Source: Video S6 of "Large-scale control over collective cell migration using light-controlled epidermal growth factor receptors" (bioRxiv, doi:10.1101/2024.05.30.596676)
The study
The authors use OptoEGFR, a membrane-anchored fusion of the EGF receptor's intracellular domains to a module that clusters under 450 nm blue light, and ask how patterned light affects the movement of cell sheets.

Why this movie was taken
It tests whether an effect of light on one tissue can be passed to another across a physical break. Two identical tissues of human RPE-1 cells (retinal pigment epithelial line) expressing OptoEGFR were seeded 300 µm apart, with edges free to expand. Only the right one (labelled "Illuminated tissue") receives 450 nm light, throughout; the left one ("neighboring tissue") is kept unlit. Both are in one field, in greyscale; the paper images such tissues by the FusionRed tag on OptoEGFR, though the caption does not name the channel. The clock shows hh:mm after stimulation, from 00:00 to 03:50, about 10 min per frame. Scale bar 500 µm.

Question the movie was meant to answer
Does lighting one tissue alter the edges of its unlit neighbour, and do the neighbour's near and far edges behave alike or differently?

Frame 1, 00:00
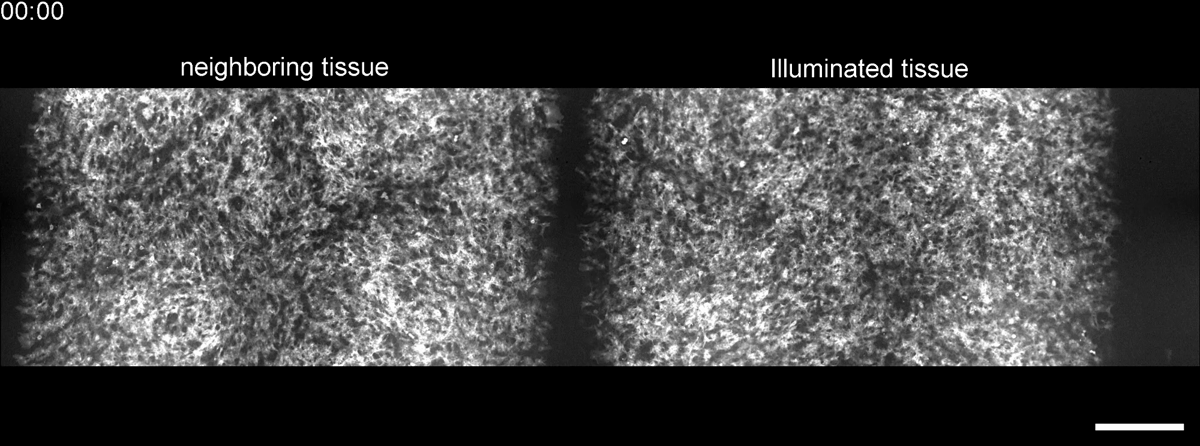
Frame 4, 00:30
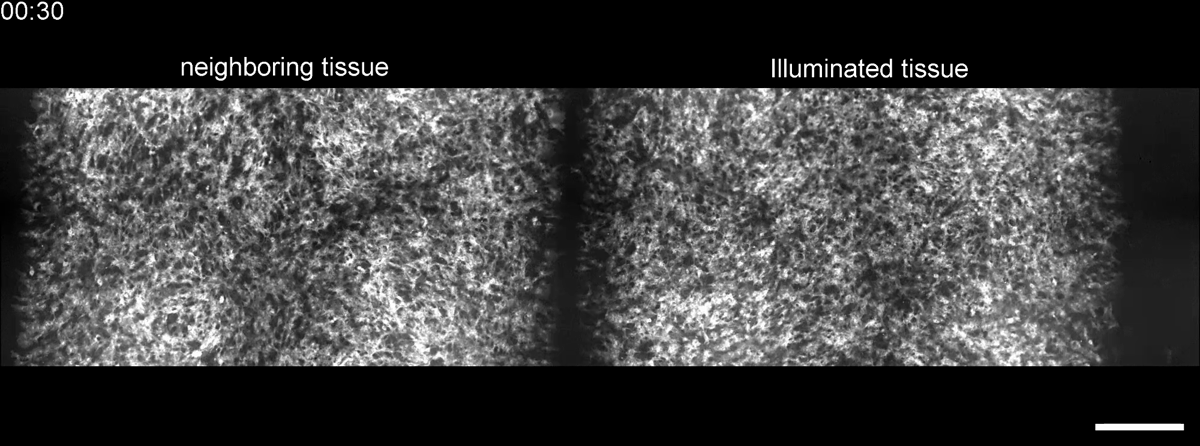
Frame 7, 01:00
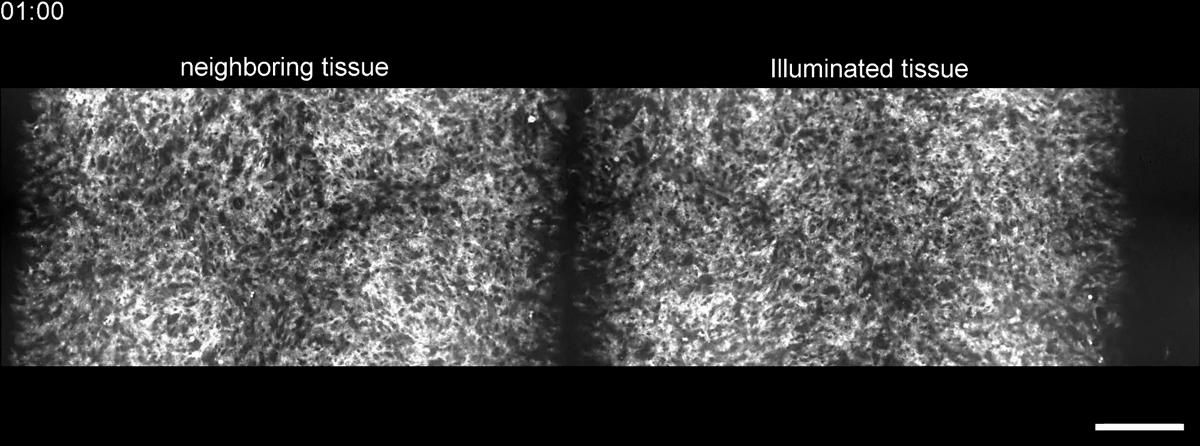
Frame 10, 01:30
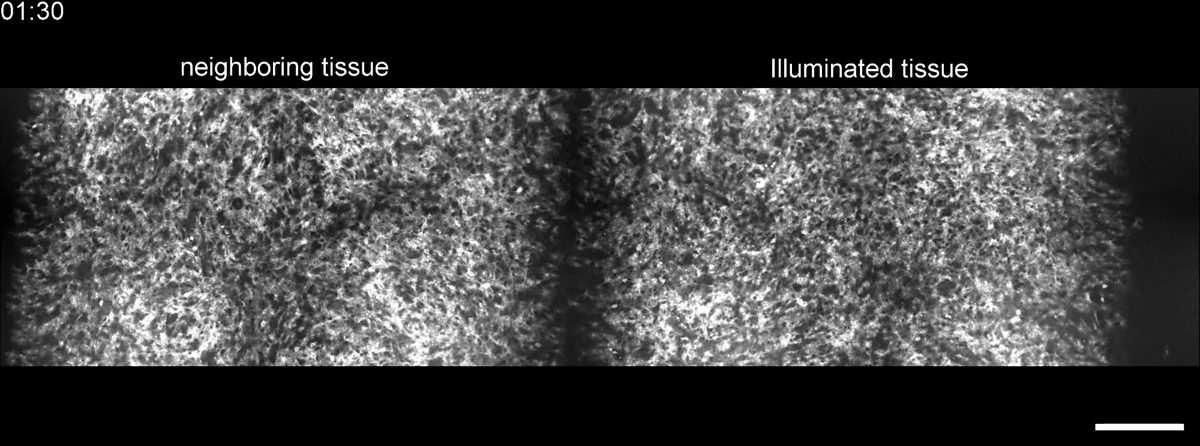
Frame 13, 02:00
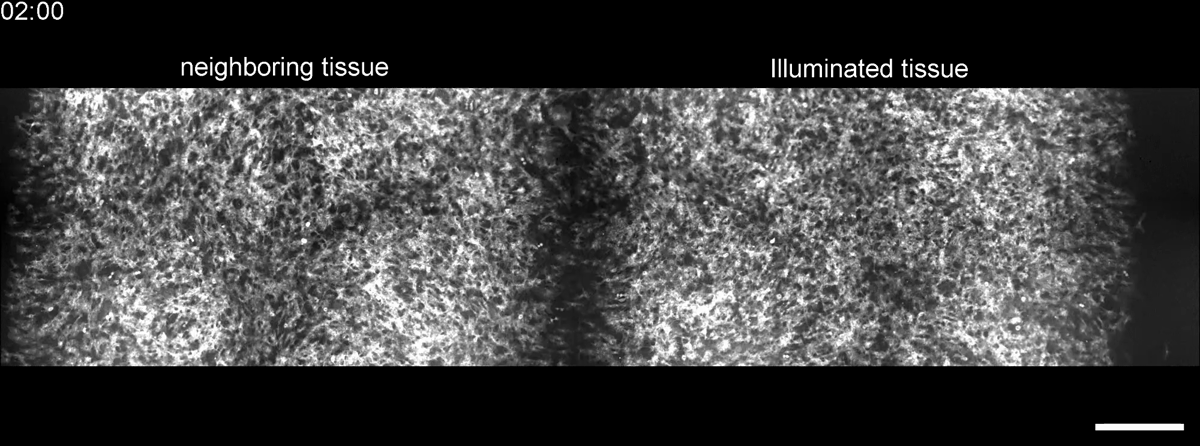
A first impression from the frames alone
Light appears to speed only the lit sheet's outer edge, not its edge facing the neighbour. By 02:00 the lit outer front had advanced about 80-90 µm against about 60 µm at both unlit edges. The lit gap-facing front was no faster than the unlit ones even while most of the gap was open, and it ended at about 85-90 µm against 150-160 µm outside. If the whole sheet received light, uniform OptoEGFR clustering should have favoured both free edges. Possible causes are local inhibition by the facing tissue (crowded medium, depleted or competing factors), a light mask that stops short of the gap so cells leave the lit zone as they advance, or the sparser, more ragged start of that edge. The mask explanation is the most ordinary and must be excluded first. The movie asked about the neighbour's edges, so this asymmetry within the lit tissue could be missed.

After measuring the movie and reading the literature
Lit sheet's gap-facing edge lags its outer edge
In the one recording available, a light-stimulated cell sheet spread about 1.5 times further in 90 minutes at its outer edge than at the edge facing an unlit neighbour, but the lag was already there in the first half hour and its cause (light pattern, seeding or the neighbour) cannot be told from this movie.

The tests that would settle this are missing: no measured light map, no second lit pair, no pre-light baseline. What follows is one pair of tissues.

A sheet stimulated through a light-clustered EGF receptor should spread faster at every free edge. In Video S6 the two edges of the lit sheet differ. By 1:30 cells in the outer 70 µm had moved 51 µm at the open outer edge and 33 µm at the edge facing the dark neighbour; the neighbour's own edges moved 44 and 40 µm. The outer edge led in 17 of 21 row-blocks, and the ratio was 1.54-1.69 whatever depth was measured. The outer edge's rise to 34-38 µm/h, spreading inward, is the expected light response.

The stronger reading, that the inner edge missed the light response, does not hold firmly. Its lag was already present at 0:30 (4.6 µm). Its later gain in speed was smaller than the outer edge's over the whole edge (5.7 against 13.7 µm/h), but not clearly so where the gap was wide (7.8 against 9.8), and it was larger there with a 30-minute baseline. So 'no faster than unlit edges' stands for this pair, while 'slower than unlit' and 'not stimulated' remain uncertain.

The visible gap was 114-256 µm in 20 of 21 row-blocks rather than 300. Faint fronts met early, though cell bodies stayed over 40 µm apart until 1:30. The original end-point contrast therefore mostly records closure, but closure does not explain the early lag.

Ordinary causes seem likelier, about 75% together. The inner edge began dimmer, and an isolated dark disc in Video S5 varies up to twofold between opposite arcs. Against this, the lit disc varies by only 1.28-fold, the dark sheet here is nearly symmetric, and brightness does not predict speed. Alternatively the light was weak there: Fig. 4A ends it inside the gap, and the mask was taped in place by hand (inferred from Fig. S2B). Yet no inward flow or mask edge is visible.

Inhibition by the neighbour is less likely. The neighbour's own facing edge was not slowed here or in the authors' eight tissues, and speed did not follow gap width. It would need to act on lit cells alone.

The paper scores only the dark tissue. The nearest other work opened measured colliding sheets at outer edges, without light. The useful outcome is a control: map the light and score both lit edges in the existing replicates.

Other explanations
1. Inhibition of the lit edge by the facing tissue before contact, about 10%.
FOR: the fastest edge faces open space; the lit gap edge is no faster than unlit edges.
AGAINST: the neighbour's own gap edge is not slowed (near 44, far 40 µm at 1:30), nor on average in N=8 tissues of Fig. 4B; lit-gap speed does not track gap width (rho 0.10, p 0.67; low power). It would have to act on lit cells only.
TEST: lit-lit and lit-alone sheets at several gaps; cannot be run here.

2. Contact and gap closure, about 8% as main cause of the early lag; certain to act late.
FOR: gap-edge speed falls to 2-6 µm/h at the end; faint fronts join early.
AGAINST: the lag is there by 0:30, and more than 40 µm of cell-body gap remains in 21 of 21 rows at 1:30.

3. Measurement artefact, about 5%.
FOR: ragged, faint margin; row intervals use one tissue.
AGAINST: same result at three depth settings.

4. The outer edge is unusually fast, about 2%.
AGAINST: its 34-38 µm/h agrees with lit discs (about 30-40).

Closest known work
Nearest opened: the source preprint itself (10.1101/2024.05.30.596676). Same: light speeds free edges by about 40%, and this pair assay. Differs: only the dark tissue is scored.

Nearest other paper opened: PMC9276766 (Heinrich 2022, colliding tissues; passages read). Same: pairs of expanding sheets; outward speed 29.4 ± 2.3 µm/h measured at OUTER edges. Differs: no light; no inner/outer comparison before contact in the passages read.

PMC7498264 (passages read): MDCK edge speed largely independent of size and density, which counts against a simple density account. PMC10354467 (passages read): population-pressure models of collision; no light. PMC8548211, PMC4831833: search openings only.

Left as new: one unreplicated measurement that a lit sheet's gap-facing edge lagged its outer edge.

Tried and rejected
- Claim of the earlier draft that the gap edge 'misses the light boost': narrowed, since the gain difference disappears in wide-gap rows and with a 30-min baseline.
- Claim of the earlier draft that early contact explains much of it: narrowed, as cell-body gaps stay open to 1:30.
- Texture fronts across the gap: fail once faint fronts join; replaced by PIV.
- Finding the mask edge from brightness, jitter or correlation: no usable step.
- Gap-width dependence: none found, low power.
- Brightness as a density account: no positive relation within edges.
- 45° S5 sectors as null: too short, so 90° arcs used.

